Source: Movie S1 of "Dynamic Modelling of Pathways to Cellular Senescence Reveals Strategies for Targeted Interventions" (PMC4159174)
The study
The authors combine a mathematical model with experiments on cultured human MRC5 embryonic lung fibroblasts, made senescent by 20 Gy X-irradiation, to study signalling, oxidative stress and mitochondrial turnover in senescence.

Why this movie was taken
It compares mitochondrial dynamics in one young (control) and one senescent cell, shown side by side. The panels are not labelled and the text does not say which side is which; the caption's order (young, then senescent) may not match left and right. The time after irradiation is not given. Cells express a mitochondrially targeted red fluorescent protein. Spinning disk confocal z stacks of the whole cell were taken every 20 s for 30 min (90 frames), deconvolved and segmented in 3D. Colours are not different markers: each colour identifies a separate part of the mitochondrial population, as found by object analysis software. Scale bars 10 µm. No clock is printed.

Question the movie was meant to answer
How do the mitochondrial networks move, fuse and divide over 30 min in a young and in a senescent fibroblast, and do the two cells differ?

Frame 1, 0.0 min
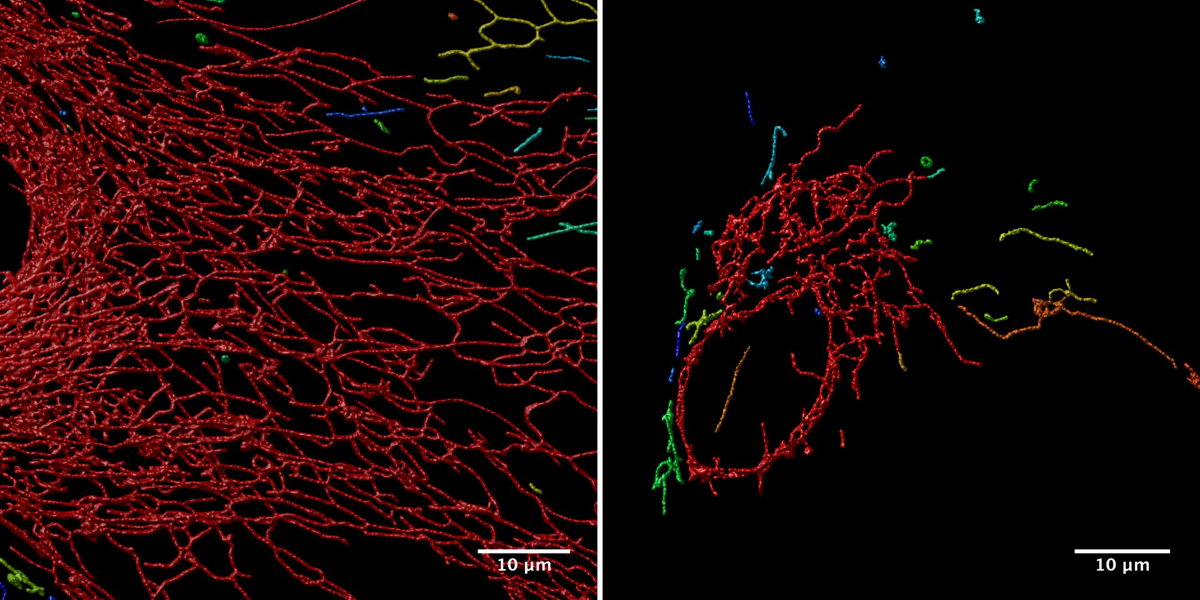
Each fibroblast holds its mitochondria as a tubular reticulum that is constantly remodelled. From other work, mitofusins and OPA1 fuse the membranes, Drp1 divides them, and motors carry tubules mainly along microtubules. Fusion lets tubules share contents, while fission frees pieces for transport or mitophagy. The movie asks whether senescence changes this traffic; the matrix-targeted fluorescent protein outlines the organelles but does not report their membrane potential or function.

At the start, the two cells differ strikingly. The larger cell has packed its mitochondria around a dark space that is probably the nucleus, cut off by the field edge, and sends long, roughly aligned, branching tubules outward. Nearly all of them are segmented as one connected object, with few separate pieces, although closely packed tubules could be merged by the analysis. The smaller cell has a modest network that encircles a probable nucleus about 15–20 µm across and concentrates on one side of it. Around this lie many independent rods, small branched pieces and a ring, and one long tubule reaches far into the periphery.

Senescent fibroblasts typically enlarge, gain mitochondrial mass and become hyperfused, so the larger cell is probably the senescent one, but the panels are unlabelled. One frame shows connectivity, not fusion or fission rates.

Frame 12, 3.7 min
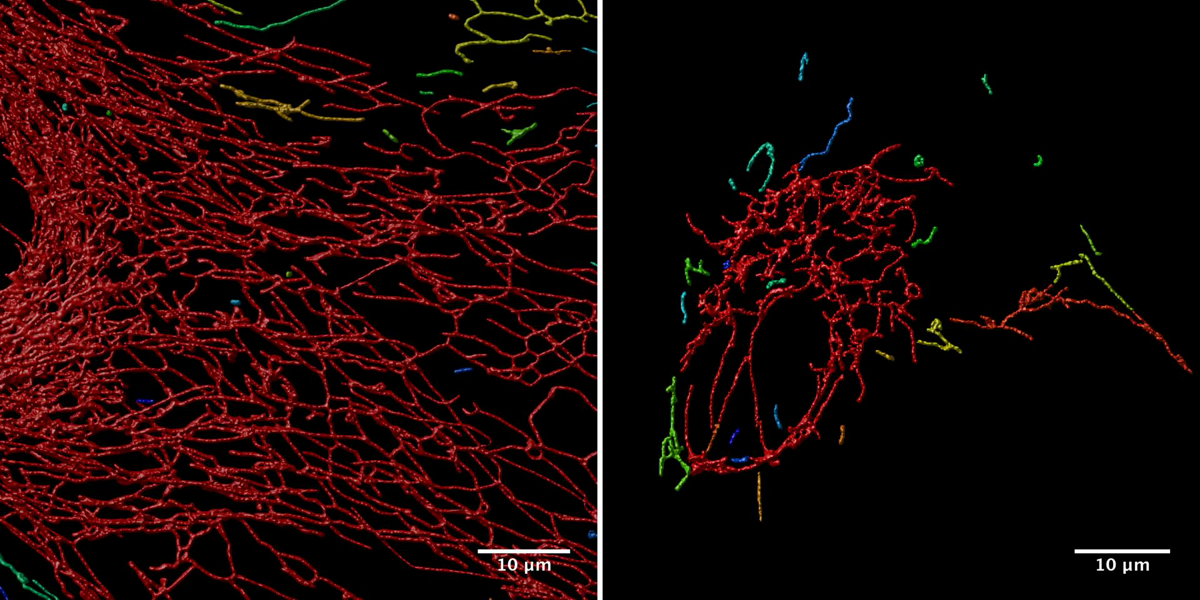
Both fibroblasts are remodelling their mitochondria, but connectivity is much less stable in the smaller cell. Its main network separates into two large parts by 1.3 min, the boundaries shift over the next minute and a half, and most of it is one object again at 3.0 min. It is then cut into at least four large parts at 3.4 min, its most divided state so far, and is whole again 20 s later. A few junctions probably hold it together, so one fission or fusion can separate or rejoin a large part; tubules crossing the resolution limit could mimic this. Fusion followed within a minute by fission is known in other cultured cells (PMC3359327), so brief links can be real. A tubule protruding from the network stays attached at 3.0 min but is separate at 3.4 and 3.7 min, consistent with fission. Where one isolated rod lay over the probable nucleus, several strands now span it and join the network, suggesting tubule extension and fusion.

The larger cell also shifts its tubules locally and sheds pieces, including a branched bundle at its edge that is separate by 3.0 min and remains so. Its main network nevertheless stays whole, probably because parallel tubules and cross-links offer alternative routes around each break. Greater connectivity therefore need not mean less fission.

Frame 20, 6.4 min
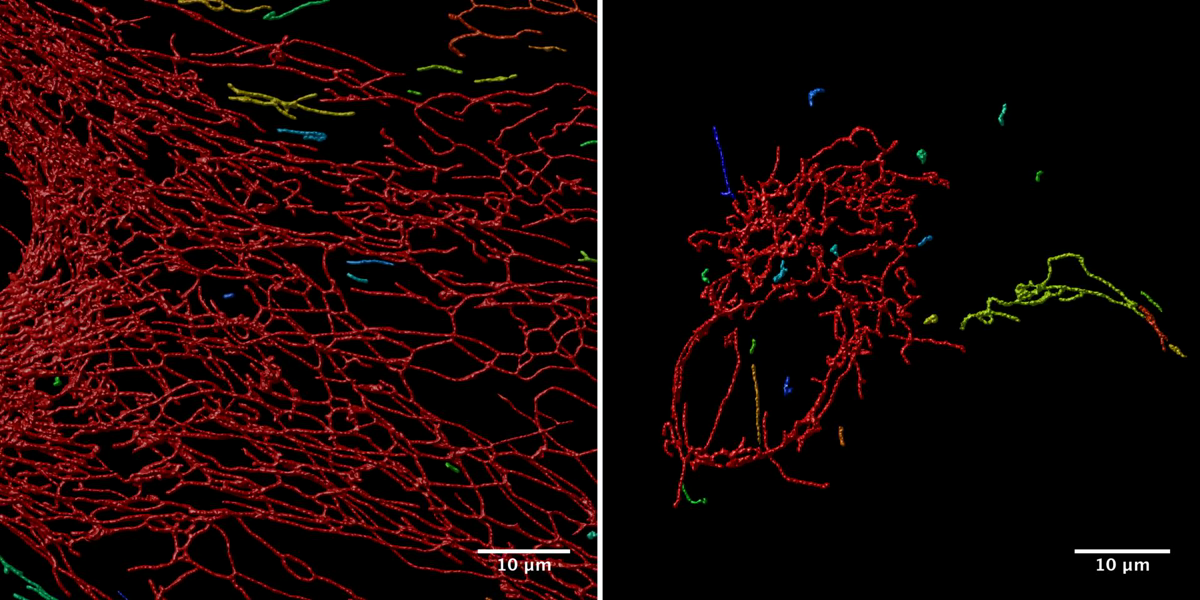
The smaller fibroblast divides and reunites its main network twice while it exchanges smaller pieces. The upper network and the nuclear rim are separate objects at 4.4 min and again at 5.7 min, and each time most of the network is joined again in the next frame, 20 s later. A large segment beside the nucleus is likewise cut off only at 4.7 min, and the protruding tubule that was separate at 3.7 min is reattached by 4.0 min. Such brief breaks fit rapid fission and fusion at a few junctions, but may also be segmentation gaps.

Gains and losses of pieces run side by side. A bundle along the nuclear flank mostly joins the network by 5.1 min, and part of the branched material facing the peripheral tubules is incorporated by 6.1 min, consistent with fusion. Conversely, one strand over the probable nucleus is separate at 4.7 min, meets the rim at 5.7 min, and by 6.4 min is separate again beside a short fragment, suggesting fission. The distant peripheral tubules join into a looped branch by 4.7 min, then separate again at shifting points, so remodelling probably occurs locally, far from the nucleus.

The larger cell moves tubules and releases short pieces without losing its main network, while its edge bundle remains separate, supporting redundant connections.

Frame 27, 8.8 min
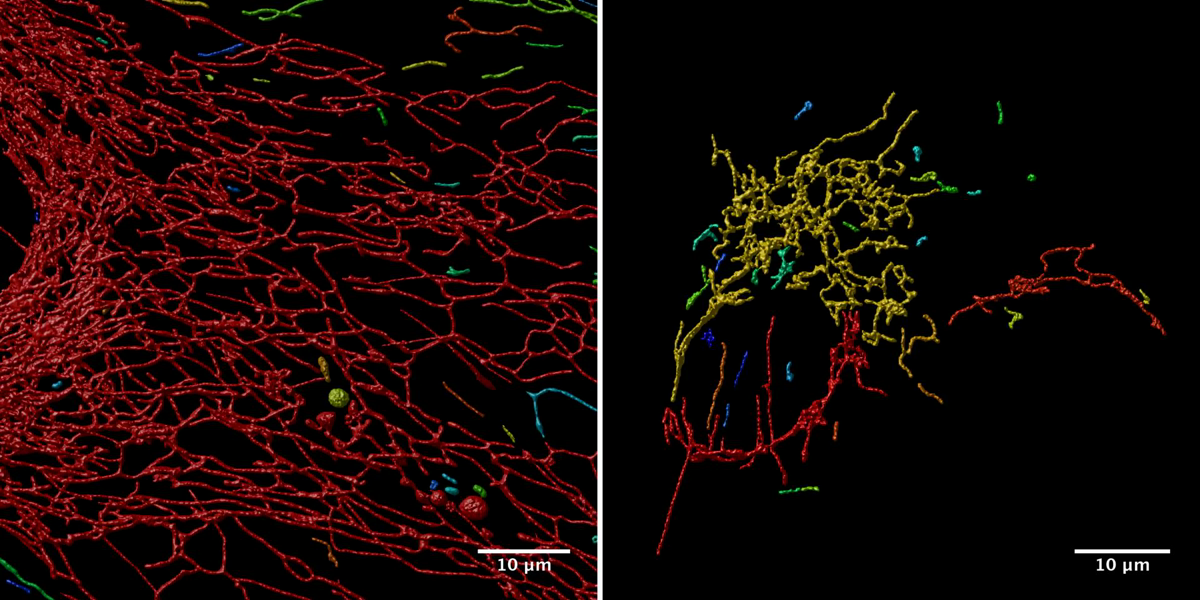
The larger fibroblast has begun to transform some tubules into swollen spheres, a local and abrupt change unlike its earlier remodelling. Tubules there are still thin at 7.4 min, but by 7.8 min a cluster of rounded bodies has appeared, so the change took 20 s or less. A second cluster is present farther from the nucleus by 8.4 min, and both persist at 8.8 min, with the largest spheres 2–3 µm across. This is probably osmotic matrix swelling, perhaps from permeability-transition opening after a local calcium or oxidant surge. Imaging light could contribute: in other fibroblasts loaded with red mitochondrial dyes, excitation alone beads the mitochondria quickly and reversibly (PMC11853634). Constriction and retraction are alternatives, and bright matrix may inflate the apparent size. At least one sphere separates as its own object, while most surrounding tubules remain thin and connected. The edge bundle rejoins the network by 7.4 min, so its separation was reversible.

The smaller cell's network splits at 7.4 min, reconnects by 7.8 min and splits along a different boundary at 8.8 min. Beyond the nucleus, one tubule lengthens from about 5 to 12 µm, probably pulled along microtubules.

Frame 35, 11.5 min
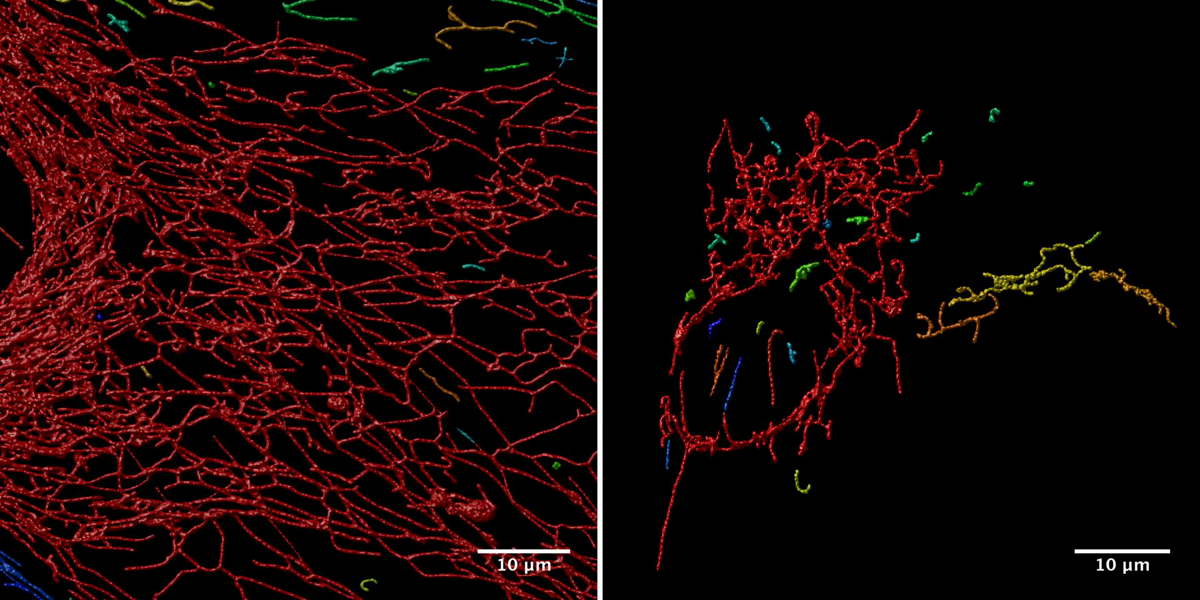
The larger fibroblast reverses its local mitochondrial swelling only in part. The sphere nearer the nucleus, separate at 8.8 min, is segmented with the network by 9.1 min and shrinks slightly, but it is still a rounded body a little under 2 µm across at 11.5 min. The outer cluster still holds a detached sphere about 3 µm across at 9.8 min, then rejoins the network and becomes a lumpy, elongated clump. Rejoining favours swollen mitochondria that can fuse again or draw out into tubules over rupture or disposal, though contact with neighbouring tubules could look the same. Tubules coiling and uncoiling below resolution remain possible. The surrounding reticulum stays connected.

The smaller cell's network is rejoined at 9.1 min, sheds a corner at 9.8 min, divides along another boundary at 10.1 min, and is mostly whole from 10.4 to 11.5 min, again suggesting a few critical junctions. Its distant branch advances 3–4 µm toward the periphery by 10.1 min, then partly pulls back by 11.1 min, probably reflecting opposing microtubule motors, while its inner end develops a side loop.

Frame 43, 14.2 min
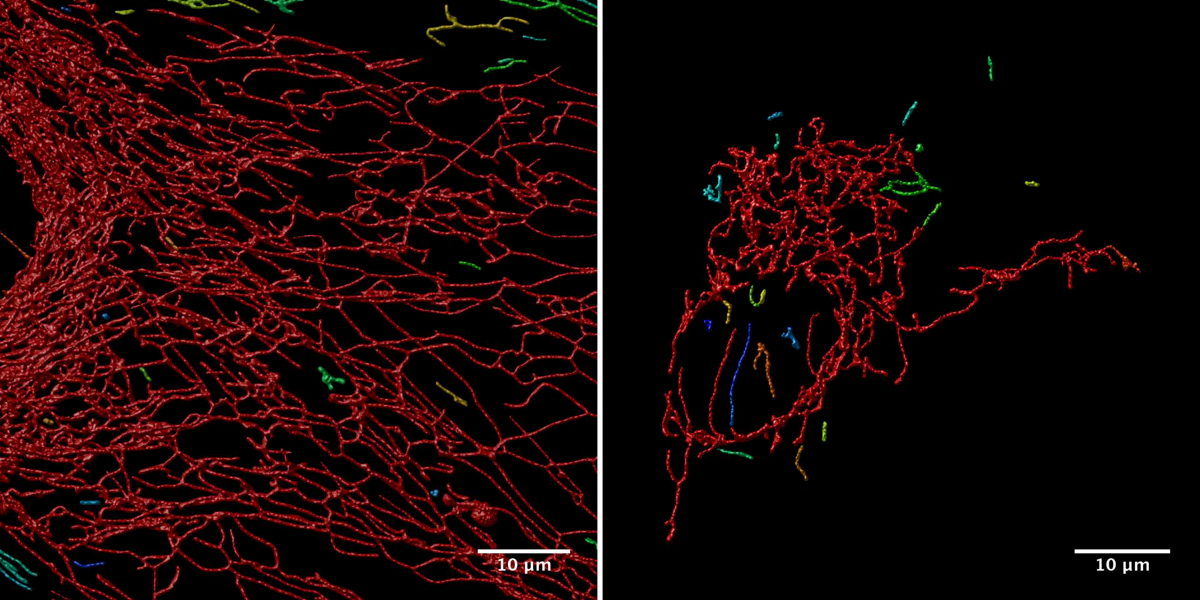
The smaller fibroblast brings its distant mitochondrial branch into the main network, so two parts that had stayed apart can probably now exchange matrix contents. The branch's inner end links with tubules on the network's flank by 13.1 min. The link is broken partway along the branch at 13.8 min, but the branch and network are one object at 14.2 min, consistent with repeated fusion and fission, though such brief changes may be contact or segmentation. Its outer tip withdraws several micrometres and the loop collapses, probably through inward motor transport or loss of tension. The long tubule below the nucleus also shortens by 3–4 µm. A corner cluster shed at 12.5 min is partly reabsorbed, leaving a small remnant.

In the larger fibroblast, the swollen body nearer the nucleus stays round through 13.1 min, flattens at 13.5 min and is no longer distinct at 13.8 min, so its recovery took about five minutes and ended quickly. By 14.2 min a detached branched piece lies nearby, possibly derived from it. The outer clump recovers less: it is a rounded body 2–3 µm across drawn out into a lumpy arm. The main network remains whole.

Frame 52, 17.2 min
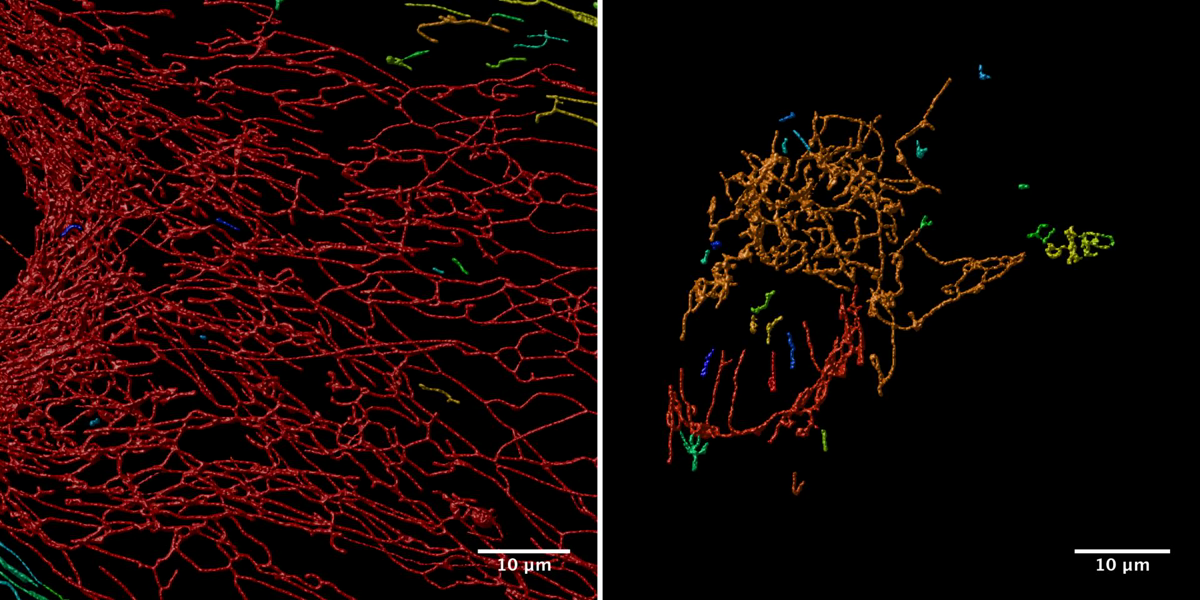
The smaller fibroblast cuts its perinuclear network in two, apparently after losing alternative routes. One nuclear flank breaks into fragments by 16.9 min, yet the network stays connected through the opposite flank; when that link also fails at 17.2 min, the lower nuclear rim becomes a separate object. This supports a few critical junctions, though the second break may prove brief. The tubule below the nucleus is a separate object at 14.8 min, then withdraws about 5 µm within roughly 20 s, suggesting rapid motor-driven transport or release of tension. The distant branch repeatedly loses and regains its connection. By 16.9 min its inner stalk is rejoined, while its outer end is separate and compacted into a convoluted cluster, probably through inward pulling or lost microtubule tension.

The larger cell joins the detached branched piece to its network by 15.5 min, releases it at 16.5 min and holds it again by 16.9 min, so the first link was short-lived and may have been contact rather than fusion. Its outer swollen body becomes irregular from about 15.8 min, suggesting partial unfolding or recovery, while the main network stays whole.

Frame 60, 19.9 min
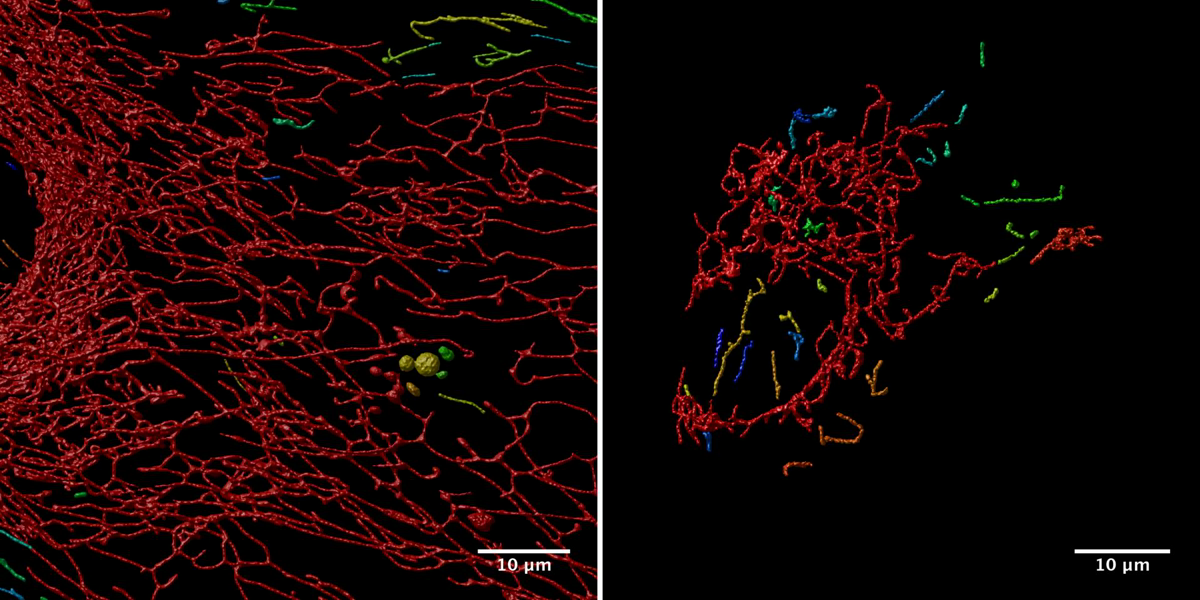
The larger fibroblast undergoes a second abrupt burst of local mitochondrial rounding and fragmentation. Tubules are still thin at 19.2 min, but by 19.6 min, within 20 s, one patch roughly 18 µm from the surviving outer body has become beads and a sphere about 2.5 µm across. Tubules beyond it are temporarily separate objects, so this break briefly defeats the network's redundancy. By 19.9 min those tubules are connected again and fewer, rounder bodies remain, consistent with beads merging or being reabsorbed. Neighbouring tubules end in curled, thickened tips around a cleared gap, suggesting recoil or retraction as well as swelling. Local calcium or oxidant stress, or imaging light, could be the trigger.

The smaller cell's rim break lasts about a minute: it rejoins by 18.2 min, separates again at 18.9 min, and is one object with the perinuclear network at 19.9 min. Just before that, at 19.6 min, the network is in at least four large parts, one of its most divided states, yet it reunites within 20 s. A straight peripheral tubule about 10 µm long, first evident around 18.5 min, persists, probably extended along microtubules.

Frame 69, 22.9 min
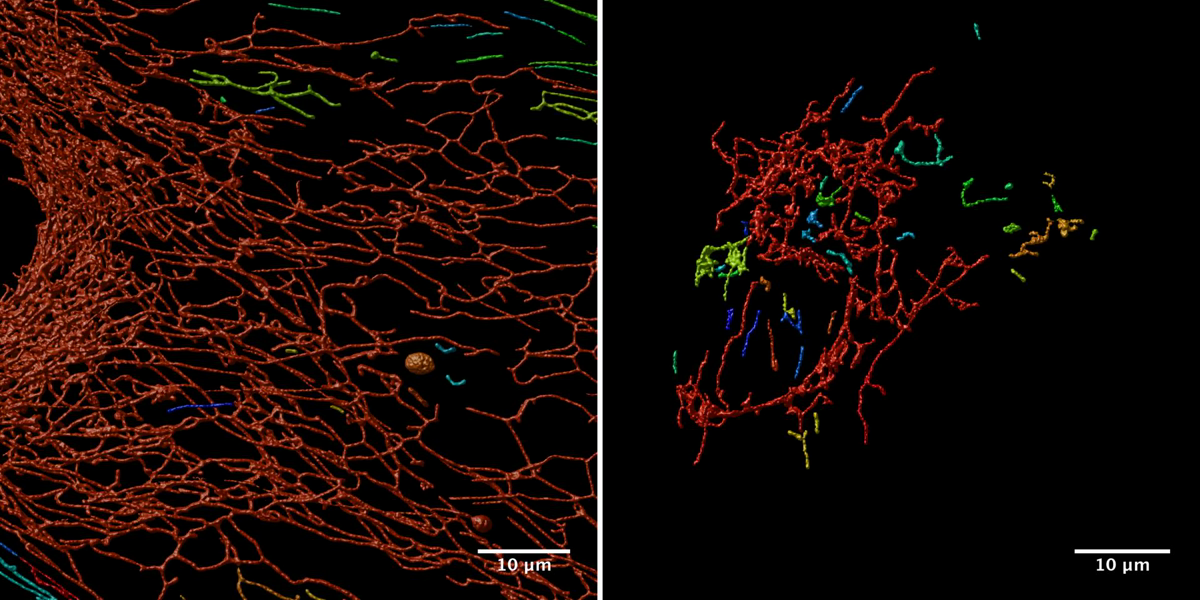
The larger fibroblast gathers the products of its second burst into one swollen body instead of leaving scattered fragments. By 20.6 min the beads and sphere become a single oval mass about 4.5 µm long, consistent with fusion or tight clumping, which contracts to about 3.3 by 2.4 µm by 22.9 min. Nearby curled, thickened tips have largely thinned and straightened, so the surrounding tubules probably recover volume and tension sooner than the core. The older outer body has shrunk from about 3 µm to about 2 µm across but persists, so recovery can remain incomplete for more than ten minutes. Elsewhere a tubule about 7 µm long is separate at 22.2 and 22.9 min, yet the network stays whole.

The smaller cell divides at the nuclear rim at 20.2–20.6 and 22.2 min but is rejoined at 20.9 and 22.9 min. One corner cluster switches so often that contact or segmentation may explain it. The straight peripheral tubule behaves more convincingly: it parts from a hooked piece by 20.9 min, the gap widens to about 3 µm by 22.6 min, and the two touch end to end again at 22.9 min, consistent with fission and then renewed contact or fusion. A tubule below the nucleus extends outward several micrometres by 22.9 min.

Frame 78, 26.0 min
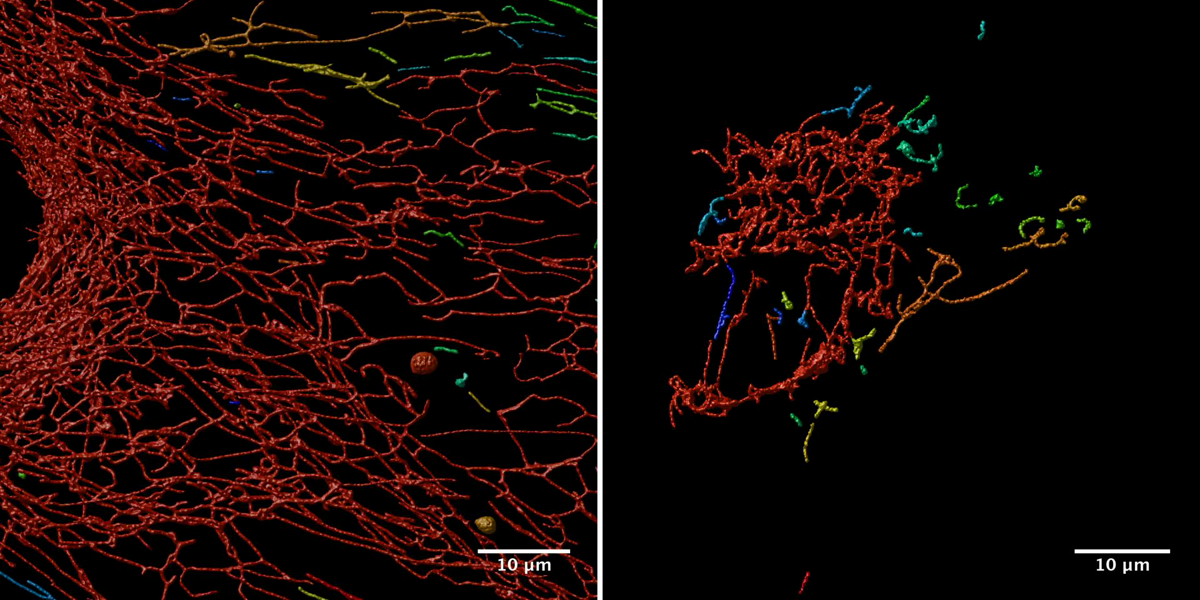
The smaller fibroblast exports part of its network by stretching, cutting and carrying off a tubule. The strand below the nucleus extends 12–13 µm farther outward between 22.9 and 24.3 min, and by 24.6 min its outer part is separate. Its stalk breaks from the nuclear flank in the same frame, leaving the branched arm as a separate object through 26.0 min. The freed distal piece continues outward, and by 26.0 min only its trailing end remains in the field. Its motion, roughly 0.1–0.3 µm per second, suits kinesin-driven transport, with tension perhaps helping Drp1 divide the tubule. The branched arm loses its own outward tubule at 24.9 min, and by 25.6 min the tubule is back and longer, consistent with fission, joining of a neighbouring fragment and renewed fusion. The corner cluster rejoins by 23.6 min and remains largely incorporated, while the nuclear rim stays connected.

In the larger cell, both swollen bodies persist, the outer still about 2 µm across and the other about 3 µm, so their recovery is slow or stalled. The main network remains continuous, although a long branched strand near its edge, separate at 23.9 min and reattached at 24.6 min, is separate again from 24.9 to 26.0 min.

